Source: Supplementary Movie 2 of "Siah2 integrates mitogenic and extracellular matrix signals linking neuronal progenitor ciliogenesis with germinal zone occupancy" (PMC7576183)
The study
The authors ask how the mitogen Sonic hedgehog (Shh), the extracellular matrix, Ras/MAPK signalling and the ubiquitin ligase Siah2 relate to primary cilia and to progenitors staying in or leaving their germinal zone.

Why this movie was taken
It belongs to a set of four (Movies 2-5) from a live ciliogenesis assay. Granule neuron progenitors from postnatal day 7 wild-type mouse cerebella were nucleofected with three constructs, cultured overnight and filmed by spinning disk confocal. Green: Venus-Arl13b, a primary cilium marker. Red: Kusabira orange-geminin, marking S-G2-M phases. Blue: nuclear BFP reporting the shRNA; blue and red together look magenta. Conditions in the set are control shRNA without or with Shh-N, and Ras or Siah2 shRNA with Shh-N. This one is probably control shRNA without Shh-N, but the file does not say. Frames about 7 min apart; printed clock h:min:s, 00:00:00 to 09:54:57. Scale bar 10 µm.

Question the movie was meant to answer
What happens to the Arl13b-marked cilium as progenitors go through the cell cycle, and do any daughter cells carry one?

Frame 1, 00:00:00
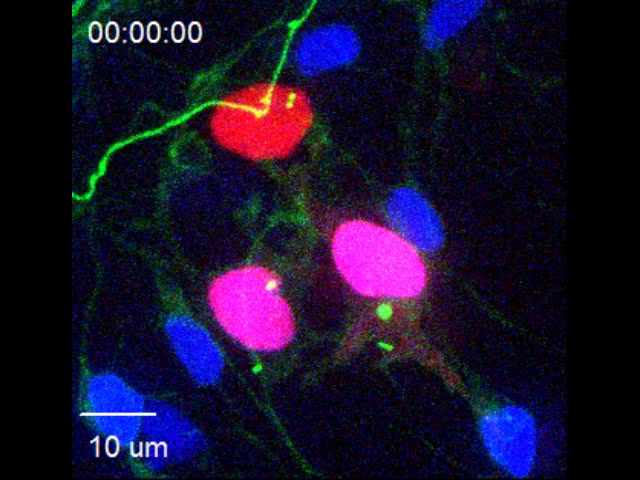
Granule neuron progenitors divide in the outer layer of the postnatal cerebellum while Shh drives them. They receive Shh through the primary cilium, a membrane-covered projection built on the mother centriole, so a cell without one should respond poorly. In granule cell progenitors, cilia are resorbed before mitosis, freeing the centrioles for the spindle, and reassembled afterwards [PMC11670249]. The movie tests whether Arl13b-marked cilia follow that course here, and whether daughters carry one. Geminin supplies the clock: it accumulates from S phase and is destroyed around mitotic exit.

Three cells are now in S or G2, with geminin filling smooth, intact nuclei, so none is visibly in mitosis. Two also carry the BFP reporter strongly. The surrounding BFP-only nuclei are smaller and lack geminin, as expected for G1 cells or cells that have left the cycle; this frame cannot separate the two.

Two of the cycling cells have a plausible cilium. In the BFP-poor one, a rod of Arl13b about 2 µm long lies over the nucleus, apart from the bright neurite that also crosses it. In the central cell, a similar rod lies in the geminin-labelled cytoplasm about 5 µm from the nucleus. If they belong to these cells, being in S/G2 has not removed them. The rounder body between the central nucleus and its rod may be a vesicle or overexpressed protein. The third cycling cell has one compact spot over its nucleus and a short fragment several micrometres away, both of uncertain identity. The long Arl13b-bright fibre is far too long for a cilium and is probably a neurite.

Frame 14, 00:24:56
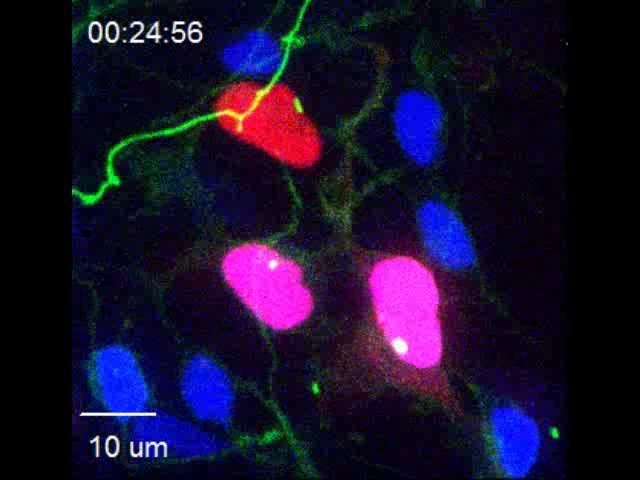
The cycling progenitors are still in S/G2 but motile. All three keep strong nuclear geminin and smooth outlines, so none has entered mitosis. The central nucleus has slid several micrometres into the process where the round Arl13b body lay, elongating and developing a waist, as if squeezed forward. In migrating granule neurons, actomyosin and microtubules drive such nuclear movement, with the centrosome often ahead; similar forces probably act here.

The round body stays at the advancing side of the nucleus, which now overlaps it. The thin rod instead drifts to the edge of the faint geminin-labelled cytoplasm and then beyond it. This weakens its assignment: the rod may belong to another cell or have been left behind, so it cannot show that this cell keeps a cilium in S/G2.

The better candidate is the rod of the BFP-poor cycling cell, about 2 µm long, which pivots but stays with the nucleus as it deforms while the neurite shifts independently. In the third cycling cell, only the perinuclear spot persists; the short fragment is lost from view early.

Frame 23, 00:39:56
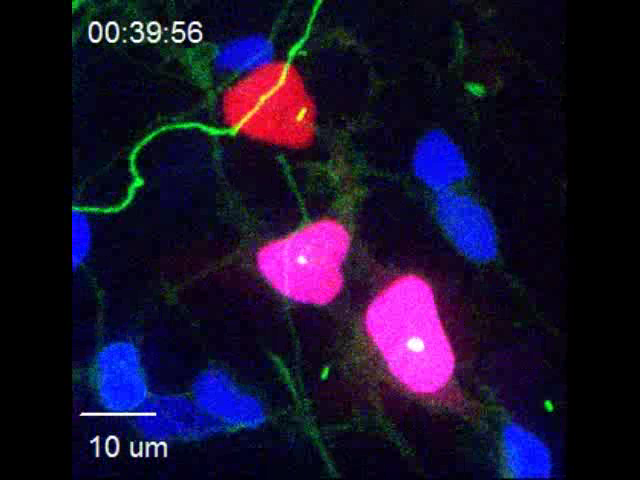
The progenitors are still moving rather than dividing: geminin stays confined to clearly bounded nuclei, so none has broken down its envelope for mitosis. Their soft nuclei are changing shape as they go. The central nucleus advances a few micrometres and its waist fills out to a single concave side, so it may be easing past a constriction. Its BFP-positive neighbour shifts several micrometres and deepens a notch into a heart shape, probably through local cytoskeletal force or pressure from surrounding processes. One BFP-only nucleus also travels about 5 µm to meet another, so motility is not limited to S/G2 cells.

The round Arl13b body now overlies the middle of the central nucleus, so my suggestion that it marks a leading centrosome is weaker; the nucleus has caught up with it.

The BFP-poor cell compacts from an elongated to a roughly triangular nucleus, yet its short Arl13b rod travels with it, at similar length. That strengthens the case for a cilium persisting in S/G2. The former candidate rod remains outside any geminin-positive nucleus. A further rod, about 1.5 µm long, stays 2-3 µm from a BFP-only nucleus at the field edge, so a geminin-negative cell may be ciliated too.

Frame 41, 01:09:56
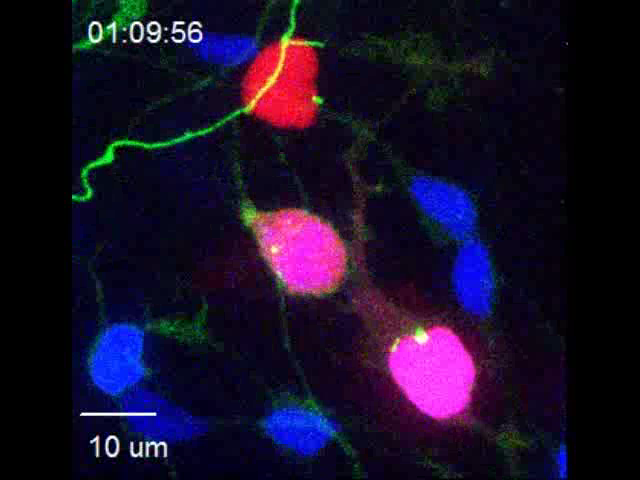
The progenitor that had a heart-shaped nucleus has entered mitosis. Its notch smooths out and the nucleus becomes oval, then between 00:59:56 and 01:04:56 geminin and BFP abruptly spill out, dimming as they fill the cell body and even a thin process. Nuclear envelope breakdown best explains so fast a mixing of two nuclear proteins. Geminin is still abundant, so the cell has probably not reached anaphase, when APC/C normally begins destroying it. The process then becomes thinner and dimmer, probably as the cell rounds up. Only small Arl13b spots remain in this cell, possibly centrosomal or vesicular; I see no rod-like cilium at mitotic entry.

The central cell stays in S/G2 with an intact nucleus. Its neighbouring rod travels several micrometres to meet that nucleus, while the round body shifts to the same side. My suggestion that the rod was foreign or left behind now looks less likely; it is probably this cell's cilium. The BFP-poor cell keeps its short Arl13b structure, now projecting from the nuclear edge.

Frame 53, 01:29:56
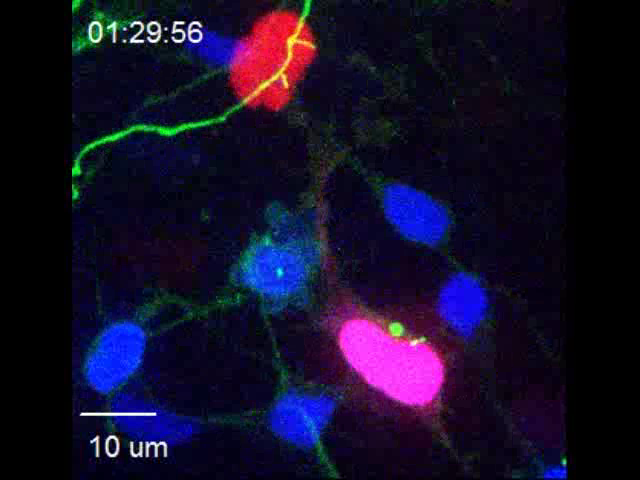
The mitotic progenitor rounds into a near-sphere by 01:19:56, then rapidly loses geminin: it is much dimmer at 01:24:56 and undetectable at 01:29:56, while BFP remains. This selective loss fits APC/C switching on at anaphase, about 20 minutes after envelope breakdown. BFP then concentrates into a compact central mass while the surrounding cytoplasm becomes irregular and bleb-like, suggesting nuclear reformation and a contractile cortex at mitotic exit. Only one mass is visible, so division is not yet shown; the daughters may be stacked along the viewing axis. The single Arl13b spot at its centre could be a spindle pole seen end-on or a vesicle, but no rod-like cilium is evident.

The central S/G2 cell keeps its rod, which crosses the nuclear face, overlaps the round body, then separates beyond it as the nucleus elongates. Such close coupling supports it being that cell's cilium. The BFP-poor cell also retains its rod, about 2 µm long.

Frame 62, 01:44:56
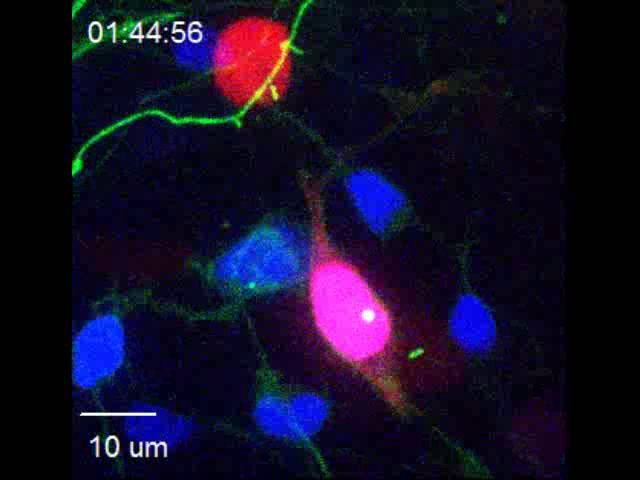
The progenitor leaving mitosis is settling back into an interphase shape. By 01:39:57 its blebs have largely gone, and by 01:44:56 it has spread and elongated, as expected when mitotic cortical tension relaxes. Geminin stays undetectable, consistent with early G1 and continuing APC/C activity. BFP fills a wider, mottled area, so nuclear reformation is not clear, and a second daughter is still not visible. Its single Arl13b spot has moved from the centre to the cell edge near a process. It might be centrosomal, but it has not lengthened into a cilium.

The central S/G2 cell's intact nucleus moves several micrometres toward its thicker process and becomes spindle-shaped. The round body stays with it, but the rod lags about 3 µm outside, so my argument from close coupling is weaker again; the rod may belong to an unlabelled neighbour.

The BFP-poor cell's nucleus rounds while its Arl13b rod persists. The rod now lies against the neurite, which bears a spur of its own nearby. Until 01:24:56 the rod was clearly detached from that neurite, however, so it is more probably this cell's cilium than a branch.

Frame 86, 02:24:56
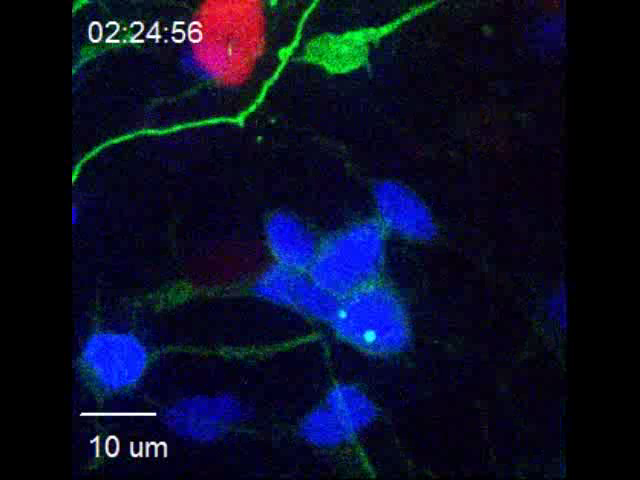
The central progenitor completes mitosis, and both divisions have now produced daughter pairs. Its nuclear envelope probably breaks down just before 01:49:56, when geminin spreads to the cell edge; the cell retracts its processes and is a sphere by 02:04:56. At 02:09:56 it elongates as geminin falls, and by 02:14:56 geminin is almost gone and two BFP masses are separating, consistent with APC/C-driven anaphase and cytokinesis. Breakdown to falling geminin again takes about 20 minutes. The first progenitor's BFP also resolves into two nuclei, so its daughters were probably overlapping earlier.

The Arl13b rod dims beside the central cell at 01:49:56 and is gone by 01:54:56. That timing fits cilium loss at mitotic entry, although its ownership is unproven and it may have left focus. The round body persists through division and ends up in only one daughter, with a smaller spot nearby that could be a fragment or belong to a neighbour. Neither is rod-shaped, so no daughter has a convincing cilium yet.

The BFP-poor cell remains in S/G2, but its rod, still clear at 02:09:56, is a dot by 02:19:56 and only a faint streak at 02:24:56. It may be shortening before mitosis, or turning end-on and leaving focus.

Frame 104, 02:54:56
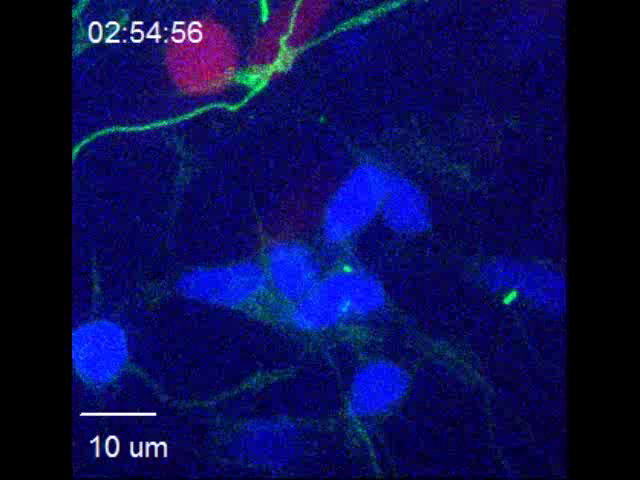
The BFP-poor progenitor is probably entering mitosis. Its geminin drops by about a quarter between 02:34:56 and 02:44:56 as the signal rounds up, then holds steady to 02:54:56, the pattern expected when the envelope opens and nuclear protein dilutes into a rounding cell. Its shrunken Arl13b streak is last seen at 02:34:56, so this candidate cilium is also lost about when mitosis begins, before an Arl13b-filled swelling, probably a growth cone, crawls along a neurite to the cell.

A second geminin-positive cell comes into view beside it. From 02:49:56 the clearest rod of the movie, over 3 µm long, lies next to this new nucleus. It probably is that S/G2 cell's cilium, but it lies between the two cells, so the owner is uncertain.

The four daughters are respreading and moving in early G1, with geminin off and nuclei shifting by several micrometres. Arl13b changes in only the daughter that received the round body. By 02:39:56 one bright spot remains. It moves along the nuclear edge, becomes irregular at 02:49:56, and by 02:54:56 there is a faint rod about 1.5 µm long and a separate spot: a regrowing cilium, or the retained body fragmenting.

A weakly BFP-positive, geminin-negative cell moves into view with a clear rod about 2 µm long, which pivots yet travels with its nucleus, a good cilium candidate in a G1 or postmitotic cell of unknown history.

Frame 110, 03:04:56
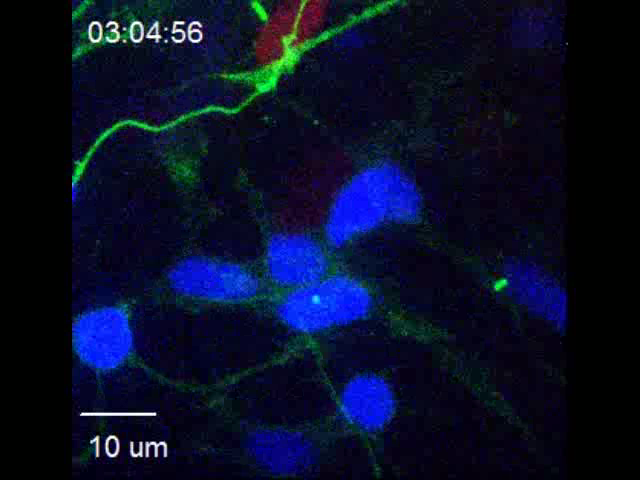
The BFP-poor progenitor has probably left metaphase. After its plateau, the rounded geminin signal halves at 02:59:56 and is gone at 03:04:56, while the other geminin-positive cell keeps its level, so neither bleaching nor a display change explains the loss. Coming about 20 minutes after probable envelope breakdown, this fits APC/C destroying geminin at anaphase, as in the earlier divisions. With so little BFP, daughters would be hard to see, and the cell leaving focus remains possible.

The rod over 3 µm long stays close to the other geminin-positive nucleus as the mitotic cell's signal disappears. That makes it more probably this S/G2 cell's cilium, and shows that a candidate cilium can last while a neighbour loses its own.

The daughter that inherited the round body has not stabilised a cilium. Its faint rod is replaced by two dots over the nucleus, the spot at the nuclear edge dims, and only one compact spot remains. This favours mobile Arl13b-bearing vesicles, fragmenting or merging, over regrowth, though an end-on cilium could look similar.

The weakly BFP-positive cell keeps its 2 µm rod, now just beyond the nuclear tip, which still fits a stable cilium.

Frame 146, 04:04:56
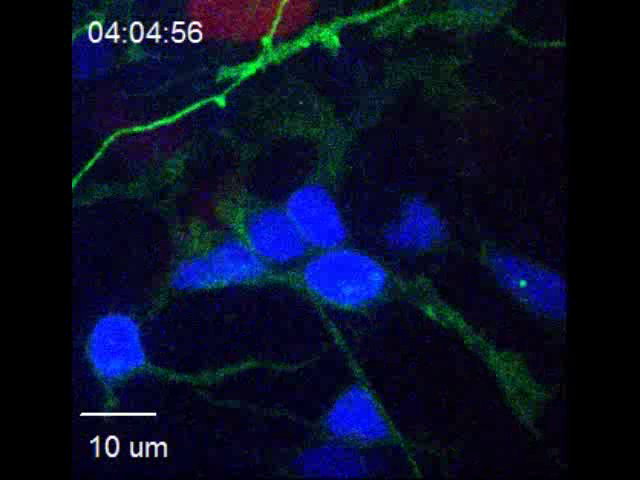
The Arl13b rods I was following as possible cilia do not stay in view. The weakly BFP-positive, geminin-negative cell keeps its 2 µm rod until 03:14:56, when it has pivoted and sits several micrometres from the nucleus. By 03:19:56 the rod is gone, and only a small spot appears at that nucleus from 03:44:55, clearest at 04:04:56. It may have been resorbed, shed or turned end-on, left the focal plane, or belonged to another cell. The longer rod beside the geminin-positive cell is still bright at 03:09:57, then passes out of the field, so its loss says nothing about resorption.

The daughter that inherited the round body builds no rod either. Its Arl13b puncta move to one nuclear edge, then the other, and fade, which fits mobile vesicles being dispersed or degraded. Almost two hours after anaphase, I see no convincing cilium on any daughter.

The daughters stay geminin-negative, consistent with G1 or cell-cycle exit, but remain motile: the other daughter of the central cell, brightly BFP-positive, leaves its dimmer neighbour and packs against the cluster. Nearby, a faint process develops a broad, growth-cone-like end. The geminin-positive cell beside the bright neurite remains in S/G2.

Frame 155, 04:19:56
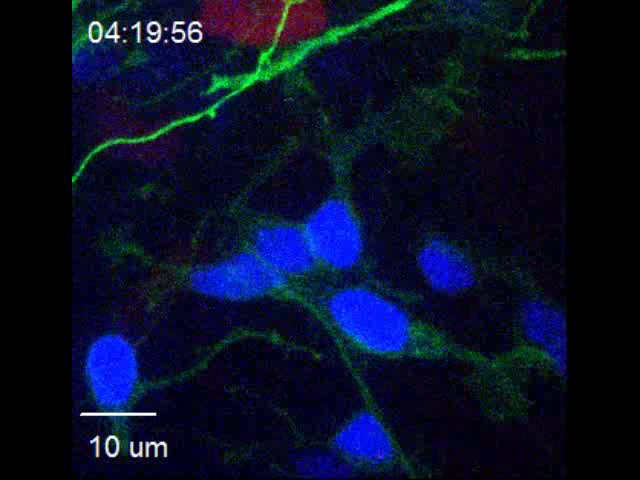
The daughter that inherited the round Arl13b body is migrating out of the cluster along the process noted earlier, which now looks like its own leading process. Its brightly BFP-positive, geminin-negative nucleus moves about 3-4 µm away from the nearest cluster nucleus, more than the shared drift, and points into a cone of Arl13b-labelled cytoplasm. By 04:14:56 that cytoplasm forms a broad, continuous front ahead of the nucleus. In granule neurons, an actin- and myosin-rich swelling of the proximal leading process precedes nuclear movement [PMC4289176]; a similar mechanism is likely here. A daughter two hours past anaphase is therefore behaving like a migrating neuron without a convincing cilium.

The process tip remodels as well. It extends a side branch at 04:09:56, and the old broad end fades while a veil-like expansion persists near the fork, consistent with exploratory actin-based growth. Another cell's neurite tip flares at 04:09:56, then thins.

The Arl13b spot over the weakly BFP-positive nucleus is gone by 04:09:56, so it gives no support for a stable cilium. The bright patch in the leading process also disperses, suggesting membrane or vesicles. Geminin-negative cells still show no convincing cilium.

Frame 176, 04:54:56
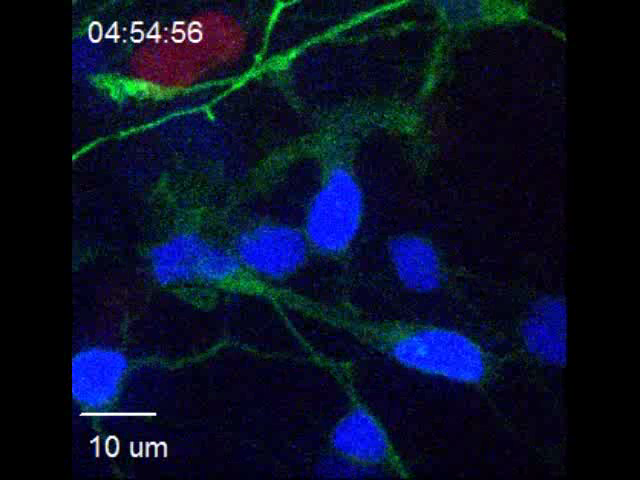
The migrating daughter translocates its nucleus, confirming that the process ahead was its leading process. The nucleus advances about 10 µm in 35 minutes, unevenly, with a large step by 04:29:56, and elongates as it goes. The swollen cytoplasm ahead shrinks and a labelled trailing process stretches back to the cluster, as expected if actomyosin and microtubule motors move the nucleus into the swelling.

A compact Arl13b spot lies over this nucleus's leading half at 04:34:56 and over its rear by 04:54:56. The nucleus may be overtaking a centrosome-associated structure, though a vesicle is equally possible; it is not a cilium-like rod.

Its sister, the other daughter of the central progenitor, sets out in a different direction: its nucleus separates from the cluster by 3-4 µm into a broadened, branched process of its own. Both daughters of one division are thus geminin-negative and polarised, which fits neuronal differentiation but does not prove cell-cycle exit. The bright neurite's growth cone advances roughly 15 µm. The geminin-positive nucleus moves about 10 µm but stays intact, so that cell is still in S/G2.

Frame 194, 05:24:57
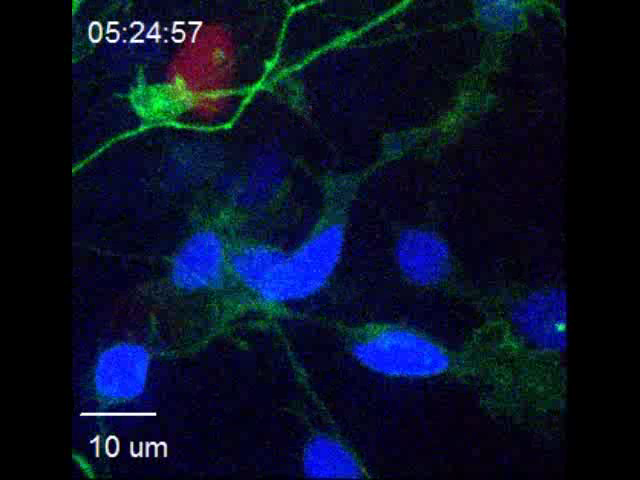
The two migrating sister cells reverse, so their nuclear movement is not committed to one direction. In the first, the cluster-facing process swells behind the nucleus by 05:04:56, the nucleus backs about 5 µm into it, and that process then thins. From 05:09:56 a rounded, Arl13b-labelled expansion appears at the outward pole and broadens into a veil, probably a new front of this cell, though a neighbour's growth cone could overlap there.

The second cell's branched front collapses into a narrow process that meets a beaded process from a cell farther out. Its nucleus elongates and slides back about 8 µm until it overlaps a cluster nucleus at 05:24:57, the two outlines together looking bent. Rearward pulling or contraction now probably outweighs forward traction.

The bright growth cone also withdraws several micrometres and spreads finger-like protrusions. The geminin-positive nucleus stays intact. From 05:14:57 a compact Arl13b spot appears at the weakly BFP-positive, geminin-negative nucleus near the field edge and persists. This is the cell that earlier carried a 2 µm rod, so the spot could be the same cilium seen end-on or returning to focus, a regrowing one, or a vesicle.

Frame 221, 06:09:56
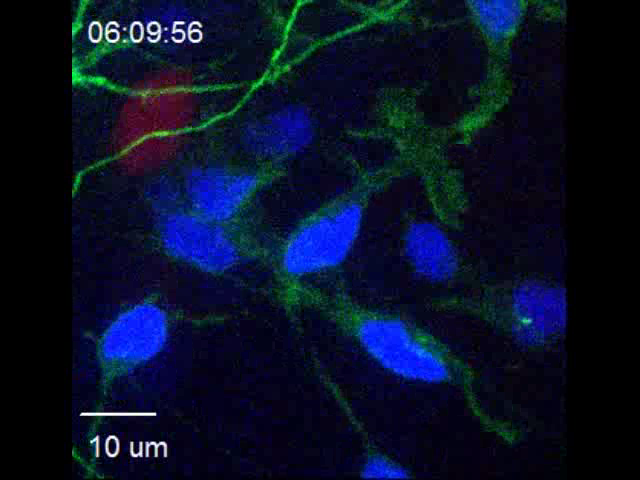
The geminin-positive progenitor is probably entering mitosis. Its nucleus slides several micrometres under the bright neurites and stays well bounded until 06:04:56, but at 06:09:56 geminin abruptly falls by about a quarter while its area widens, as in earlier envelope breakdown. Loss of focus is possible.

The second migrating cell, its nucleus clear of the cluster nucleus by 05:39:56, pauses and builds a new front, which by 06:09:56 is a broad, branched veil meeting a process from another cell. The first cell's veil narrows into a thin process without drawing its nucleus forward.

Below the cluster, a thin sheet spreads, then retracts into an Arl13b-bright knot at 05:54:56 that disperses, probably gathered membrane rather than a cilium.

The Arl13b spot at the field-edge nucleus persists for nearly an hour and now looks like a 1.5 µm rod, the same cell having shown a 2 µm rod earlier. It is the strongest current cilium candidate, though not in a traced daughter. Geminin in that nucleus, at background until about 05:30, has begun a slow, steady rise, so the cell may be leaving G1 while the structure is present.

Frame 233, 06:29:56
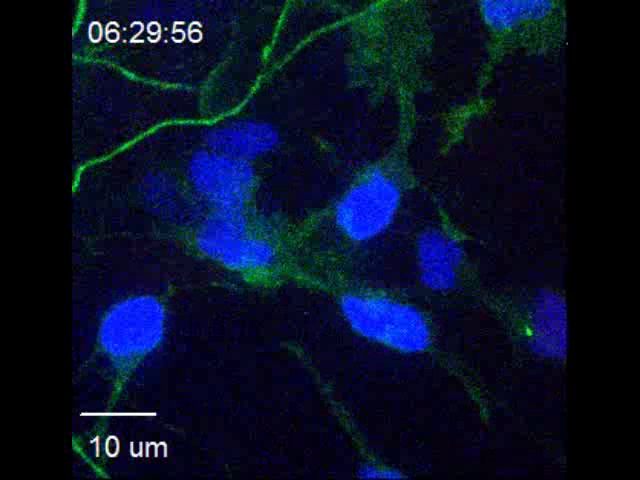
The geminin-positive progenitor has probably gone through mitosis. Its broad, soft-edged geminin signal becomes a sphere by 06:14:56, stays round at 06:19:56, dims by 06:24:56 and is gone at 06:29:56. Rounding followed by loss about 20 minutes after probable envelope breakdown matches the earlier divisions and fits APC/C activation at anaphase. The cell has almost no BFP, so daughters cannot be traced, and crossing neurites would mask a small cilium.

The second migrating cell now moves its nucleus 7-8 µm toward its veil, leaving a process stretched back to the cluster. Its side branch thins while the main front spreads farther ahead, suggesting one branch has become dominant. The other cell's process has withdrawn from it. The first migrating cell again slips about 3-4 µm toward the cluster.

The field-edge nucleus shifts outward, leaving its Arl13b spot at the nuclear edge, compatible with a cilium based near the centrosome. That nucleus also looks faintly geminin-positive, possibly early S phase.

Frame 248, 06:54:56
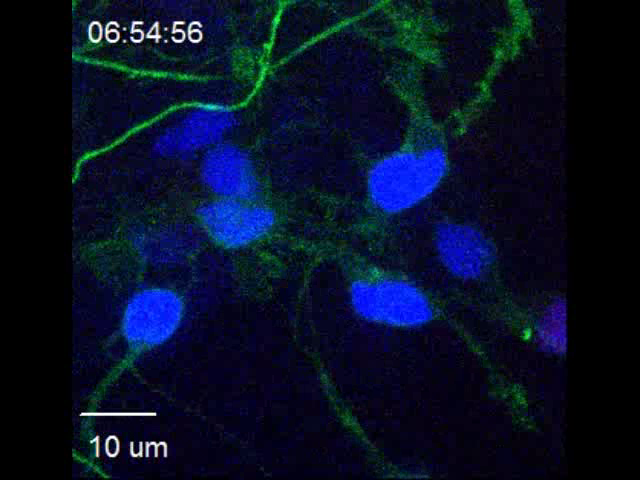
The field-edge progenitor now appears to be in early S phase: geminin has risen clearly in its nucleus, strengthening the earlier faint reading. Its Arl13b spot persists just outside the nuclear edge, more rounded at 06:54:56. If it is this cell's cilium, it has survived G1 exit, although a vesicle or a neighbouring process remains possible.

The second migrating cell advances its nucleus another 6 µm or so. A narrow beak forms on the leading side by 06:34:56, then broadens beside a notch, suggesting local pulling or confinement of a soft nucleus. Its cytoplasm narrows behind, as expected if rear adhesions release.

The first migrating cell stays nearly in place. Arl13b-labelled cytoplasm gathers on its cluster-facing side from 06:39:56, while its opposite process lengthens several micrometres and develops a growth-cone-like end. The cell is therefore still bipolar, possibly competing between two directions. The membrane patch beneath the cluster disperses without forming a cilium.

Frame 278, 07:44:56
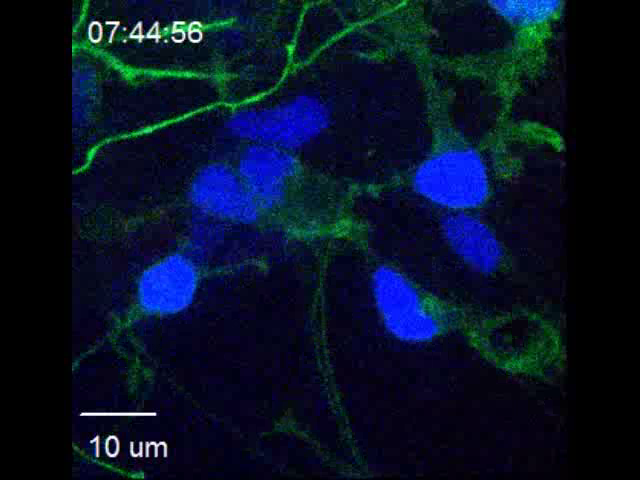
The first migrating cell turns its nucleus and shifts its perinuclear membrane without leaving its place. Its Arl13b-bright patch lies on the cluster-facing side until 07:24:56, but by 07:34:56 it lies toward the outward side as the nucleus turns obliquely. The outward process swells at the same time, and by 07:44:56 its end is a ring around a dark round centre, most simply a transient growth-cone shape, though it could be wrapping an unlabelled neighbour. The patch is probably membrane, perhaps with the Golgi and centrosome; because the whole nucleus rotates, its move alone does not show that polarity has switched.

The second migrating cell keeps its thick front and moves its nucleus about 6 µm farther from the cluster, trailing a thin process back toward it. The bright BFP cell below the cluster grows a process about 8 µm long from 07:19:56 and its nucleus shifts about 5 µm the same way. Another BFP-positive nucleus enters behind an Arl13b-rich veil, probably that cell's leading process.

The geminin-positive progenitor slips out of view with its Arl13b spot, last seen at 07:09:56, so that cilium candidate is lost without evidence of resorption. No geminin-negative cell shows a convincing rod.

